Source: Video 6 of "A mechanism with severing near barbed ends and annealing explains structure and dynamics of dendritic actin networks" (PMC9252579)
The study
The authors combine computer simulations of the lamellipodial actin network with single-molecule speckle (SiMS) imaging in XTC cells, a Xenopus cell line, to examine how actin filaments turn over and how the network is remodelled.

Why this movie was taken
Tropomyosin, a protein that binds along the sides of actin filaments, was considered as a possible contributor to network reorganisation. XTC cells expressing EGFP-tagged tropomyosin (TPM-EGFP) were imaged about 30 min after they began spreading on poly-L-lysine-coated glass. In SiMS imaging, a bright spot is a single labelled molecule bound to the actin network; diffusing molecules add to the background. No drug treatment is mentioned. It is a single greyscale panel with no region labels; the movie accompanies Figure 6—figure supplement 1, but the matching panel is not stated. The printed clock, in seconds, runs from 0 to 4.606 s, with about 24 distinct frames (roughly 0.2 s apart, inferred). Scale bar 5 µm.

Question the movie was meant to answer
Where in the spreading cell do tropomyosin speckles appear, and how long do they stay, in the lamellipodium compared with the lamella?

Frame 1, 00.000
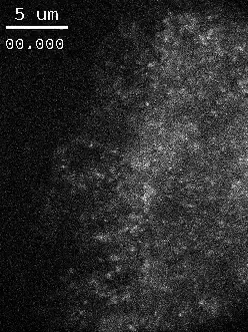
A spreading XTC cell pushes its edge outward with a lamellipodium, a thin sheet of branched actin that grows at the membrane, flows inward and is dismantled within micrometres. Behind it lies the lamella, where filaments are generally longer, less branched and associated with myosin II. Tropomyosin is a coiled-coil dimer that lies along the filament and joins end to end with its neighbours. A lone dimer binds weakly, while a chain holds on better. In other work, many tropomyosins hinder Arp2/3 branching and cofilin severing, so where they bind could influence how the network is remodelled. In this movie, a TPM-EGFP molecule that stays on a filament should appear as a spot, and its lifetime gives the time bound, limited by bleaching. Actin flow should be small over 4.6 s, so spots that vanish will mostly reflect unbinding or bleaching.

At the start, TPM-EGFP is already unevenly distributed. The cell interior carries a dense haze with many small spots and patches, probably bound molecules over a diffusing pool. Toward the free edge the signal thins to a dim margin with scattered spots and short clusters, some perhaps along bundles. The lamellipodium–lamella boundary is not marked, and one frame cannot separate brief binding from noise.

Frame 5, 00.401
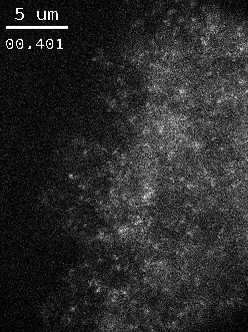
Tropomyosin seems to be exchanging quickly on a filament network that stays largely in place. Many small TPM-EGFP spots differ from one frame to the next 0.2 s later, in both the dim margin and the denser interior, while the broad distribution holds. Actin flow, typically tens of nanometres per second in such cells, would carry a bound molecule only slightly in 0.4 s. Bleaching is also unlikely to explain most losses, since new spots appear and the haze does not clearly fade. Brief binding fits, though photon noise probably accounts for some of the turnover.

Some sites last longer. In the outer margin, one spot appears by 0.200 s and is still there at 0.401 s; a freely diffusing dimer would probably have left, so this is likely a bound molecule. A patch at the edge of the dense region and clusters just outward of it remain recognisable while their brightness varies. They may be filaments or bundles where several dimers exchange, rather than single molecules staying bound.

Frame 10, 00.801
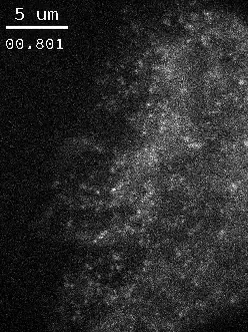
Tropomyosin keeps exchanging within tenths of a second, but some interior sites hold it longer. Deep in the dense region, one TPM-EGFP site has been occupied in every frame since the start and brightens from 0.601 s, as expected of a bound molecule joined by others, or of several dimers exchanging at one site. Nearby, a site already faintly occupied brightens by 0.601 s and becomes a short streak, perhaps dimers gathering along one filament or bundle; end-to-end contacts could help hold them there, though the movie cannot show this.

The bright spot in the outer margin has largely gone by 0.601 s, so its stay was brief, through unbinding or bleaching. The patch at the edge of the dense region changes shape but keeps signal at its centre, so that site has not emptied. Just outward, a cluster site persists and now looks like an oblique line, fitting binding along a bundle. These few examples cannot yet establish longer binding in the lamella than in the lamellipodium.

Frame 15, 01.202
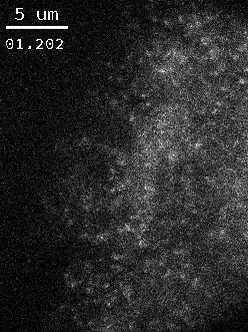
Tropomyosin keeps coming and going on a filament framework that moves very little, and the deep interior site now gives a stay of at least 1.2 s. Its TPM-EGFP signal has been present in every frame since the start, is strong at 1.001 s and is dimmer at the same place at 1.202 s. A single EGFP would be expected to stay fairly steady until it bleaches or unbinds, so such swings hint at more than one dimer sharing the site, although noise and focus also alter brightness. The nearby streak shrinks to a compact spot but stays occupied, as if some dimers left while others remained or rebound.

Long stays are not confined to the deep interior. At the outer border of the dense region, a bright spot is still detectable, though weaker, after 0.4 s, and the oblique line breaks up into a spot. A faint curved band farther out also persists, possibly a bundle or a fold of the sheet. Broad haze redistributes within 0.2 s, too fast for filament flow, so it probably reflects mobile tropomyosin.

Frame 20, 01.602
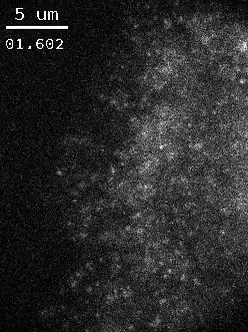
Tropomyosin continues to exchange on filaments that barely move, while some sites keep their signal far longer than individual landings. In the interior, two TPM-EGFP spots hold their positions, one compact and one that dims and then broadens; both sites have been occupied since the start, now 1.6 s. Toward the edge, several spots in a cluster also remain recognisable, so lasting occupancy is not unique to the interior, although rapid replacement of dimers could look the same.

Other binding is shorter. At 1.602 s an isolated spot appears in the outer margin where nothing was bound 0.2 s earlier, as expected when a single dimer lands. A sharp spot in the dense region is different: its site already carried weaker signal, so this looks like dimers joining an occupied site. A deep interior patch also brightens strongly. In the outer region, the lower part of a faint arc at 1.402 s breaks up into spots by 1.602 s while its upper band keeps its signal; loss of tropomyosin from one stretch, or focus and noise, is likelier than disassembly of a bundle in 0.2 s.

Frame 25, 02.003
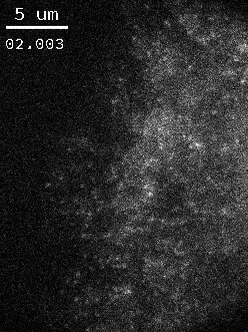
Tropomyosin exchange now separates into brief landings and sites that stay occupied. The isolated TPM-EGFP spot in the outer margin is gone by 1.802 s, so it was seen in only one frame. The sharp spot in the dense region only dims, and its site stays occupied. Another margin spot appears more than 1 µm from the first and persists to 2.003 s. Actin flow could not carry a bound molecule that far in 0.2 s, so this is probably a different dimer, or one that detached and rebound.

In the interior, a compact site brightens and then holds its place, and the patch that brightened earlier also stays. A cluster at the border of the dense region changes shape and intensifies, fitting several dimers sharing a site.

Bound tropomyosin also rides the actin flow. Over these first 2 s the spot pattern creeps toward the cell centre at about 40 nm/s in the interior and about 65 nm/s in the outer lobes. The faster rate resembles that of actin speckles in XTC lamellipodia, which move 200–300 nm in 3–5 s (PMC5539718), so these spots are probably attached to the moving network.

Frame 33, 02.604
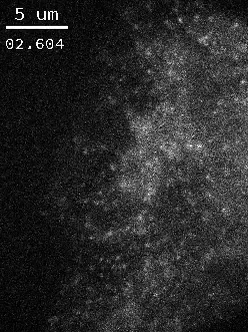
Tropomyosin keeps returning to, or staying on, the same stretches of actin while dimers around them turn over. In the interior, one TPM-EGFP site stays occupied throughout this 0.6 s, dimming at 2.403 s and recovering by 2.604 s. A faint neighbour about 0.8 µm away brightens to form a pair with it. Several dimers sharing one filament or bundle would fit, but noise or focus could add to the dip. The cluster at the border of the dense region and a patch in the upper interior also last 0.6 s.

Farther out, the oblique path near the side of an outer lobe stays brighter than its flanks in every frame, first as separate spots and then as a more continuous line at 2.604 s. Its inner part has never emptied since the start, which supports a lasting bundle, or a fold of the sheet, whose tropomyosin exchanges faster than the structure changes. By contrast, the outermost margin spot weakens by 2.203 s and is gone by 2.403 s, about 0.6 s after it landed.

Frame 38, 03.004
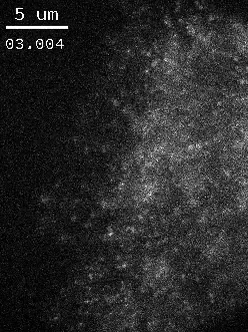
Tropomyosin remains on some actin sites while leaving others. The interior TPM-EGFP pair changes brightness by 2.804 s but keeps its place and spacing at 3.004 s; the original site has held signal since the first frame, so its occupancy has reached 3 s. Dimers exchanging on a shared filament or bundle would fit, and a long-bound dimer could contribute. A sharper spot deeper in the cell is seen only at 2.604 s, so long stays are not general there either.

Farther out, the oblique line breaks up but leaves one bright spot on its path in all three frames. This fits uneven tropomyosin loss from a lasting bundle better than loss of the bundle itself. Just outside the dense region, another spot strengthens at 2.804 s; its site too has been occupied since the start, so this is renewed binding rather than a first landing. The patch at the dense border fades and then brightens again, suggesting renewed binding, though diffusing haze may contribute.

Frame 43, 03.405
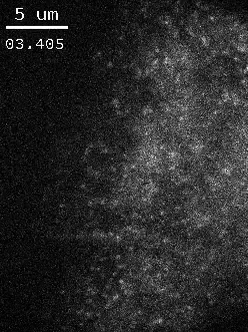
Tropomyosin continues to exchange on actin sites that outlast its individual landings, and one of the clearest long stays is outside the dense region. There, the TPM-EGFP spot that strengthened at 2.804 s peaks at 3.204 s and is weaker at the same site at 3.405 s; with signal in every frame so far, the site has been occupied for 3.4 s. The interior pair loses its two-spot form, leaving a diffuse patch in the same place. Deeper in, another faint site sharpens by 3.405 s, perhaps as further dimers bind.

Farther out, signal spreads from around a bright spot into a row several micrometres long, already visible at 3.204 s and stronger at 3.405 s, when the inner part stands nearly twice as far above its flanks as at 3.004 s. Dimers decorating an existing bundle would explain this better than a bundle assembling in 0.4 s, though the movie does not label actin. The patch at the dense border weakens again, so its recovery was short-lived, and the outermost margin spot lasts to 3.204 s and then fades. Long-held sites therefore exist in both regions, but such examples do not show which region holds tropomyosin longer on average.

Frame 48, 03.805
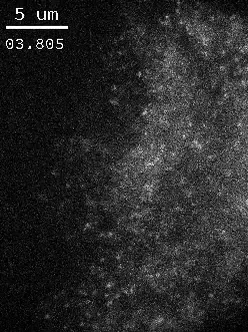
Tropomyosin is leaving the long outer row within a few tenths of a second while still marking parts of its path. By 3.605 s the row of TPM-EGFP loses most signal from its outer half and its inner part falls back to the level seen before it filled, leaving a few separate spots on or near the path by 3.805 s. Full decoration was therefore brief, which argues against a stable end-to-end chain along the whole row. Dimers caught transiently on an underlying bundle would fit, though actin is not labelled.

Other sites hold tropomyosin longer. In the interior, a diffuse patch condenses into a bright spot at 3.605 s and becomes a short streak by 3.805 s, on a site occupied since the start, probably by several dimers exchanging along one filament or bundle. A patch at the dense border sharpens in place, and the spot just outside it remains detectable, so that site has now held signal for all 3.8 s. The deep site that sharpened at 3.405 s also stays occupied through 3.805 s.

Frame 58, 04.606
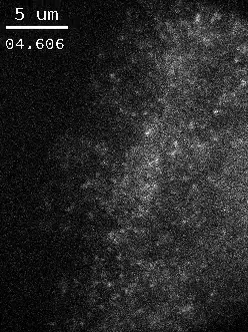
Tropomyosin stays on a set of actin sites while other dimers come and go around them. In the interior, TPM-EGFP spots line an oblique path at 4.005 s, thin out, and mark much of it again at 4.606 s. The bright spot on that path at 4.606 s lies at a site with signal in every frame of the movie. A lasting bundle or filament with exchanging dimers would explain this, and some dimers may simply stay bound.

Nearer the edge, one cluster spot brightens abruptly at 3.805 s and then holds steady to the end, at least 0.8 s, as expected of a dimer that lands and stays; spots also recur along a short outer row. By contrast, an isolated margin spot appears only at 4.206 s, and a dense-border spot builds up from 4.206 s to its peak at 4.606 s.

Taken over the whole movie, occupancy lasts longer inside. Of the bright spots, beyond chance overlap, about 65% in the dense interior still mark an occupied site 1 s later, against about 38% in the dim outer zone; after 4 s the values are roughly 50% and 20%. If the dim, faster-flowing zone is mainly lamellipodium, tropomyosin is retained longer in the lamella, though the boundary is not marked and a site may hold several dimers in turn.

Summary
Tropomyosin dimers exchange between a mobile pool, which probably supplies much of the haze, and an actin network that carries bound dimers slowly inward. TPM-EGFP is dense in the cell interior and thins to scattered spots toward the free edge, a pattern that holds from 0 to 4.606 s. Many spots are seen in one or two frames, such as the isolated margin spot at 1.602 s. Others mark sites occupied from first frame to last: a deep site, the interior site that becomes one of a pair at 2.604 s, and a spot just outside the dense region. The spot pattern moves toward the cell centre at about 30–45 nm/s in the interior and 60–80 nm/s in the outer lobes, so many spots are probably attached to flowing actin. In the outer region, a lasting track fills into a row several micrometres long at 3.204–3.405 s and thins again by 3.805 s. Signal inside the cell falls only about a tenth over the movie, so bleaching alone is an unlikely cause of the brief stays.

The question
Largely answered for this cell. Tropomyosin speckles appear in both the dim outer zone and the dense interior, but they stay longer inside. Beyond chance overlap, about 38% of bright outer spots still mark an occupied site after 1 s, against about 65% inside; after 4 s the values are roughly 20% and 50%. Sites holding signal in at least three quarters of the frames are about four times denser inside (33 against 7 per 100 µm²). Brief landings occur in both zones, and a few outer sites also last. The dim zone is probably mainly lamellipodium, since it flows faster, as lamellipodia do relative to lamellae in other cells (PMC2535565), but no marker fixes the boundary. These numbers describe occupied sites; crowding and successive dimers mean they are not single-molecule lifetimes. Sparser labelling with an actin marker is needed for those.

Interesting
1. Tropomyosin leaves the outer network sooner than the inner one. Less branched, myosin-associated filaments inside may let dimers form chains that hold better, or outer filaments may turn over too fast. I am fairly confident of the difference in site occupancy, not of the cause. Inhibiting Arp2/3, or weakening end-to-end contacts between tropomyosins, would separate these.

2. An outer track fills and thins within about 0.6 s (3.204–3.805 s), though its inner part carries signal throughout. Dimers may bind a lasting bundle without forming a stable chain along it; a fold of the sheet is an alternative. I have moderate confidence in the change, low in the cause. A second-colour actin marker and faster imaging would test it.

3. Broad haze redistributes within 0.2 s, well beyond photon noise and too fast for actin flow. A mobile tropomyosin pool is likely, but changes in cell thickness or focus could contribute. Free EGFP in a second channel, or fluorescence correlation spectroscopy, would help separate them.

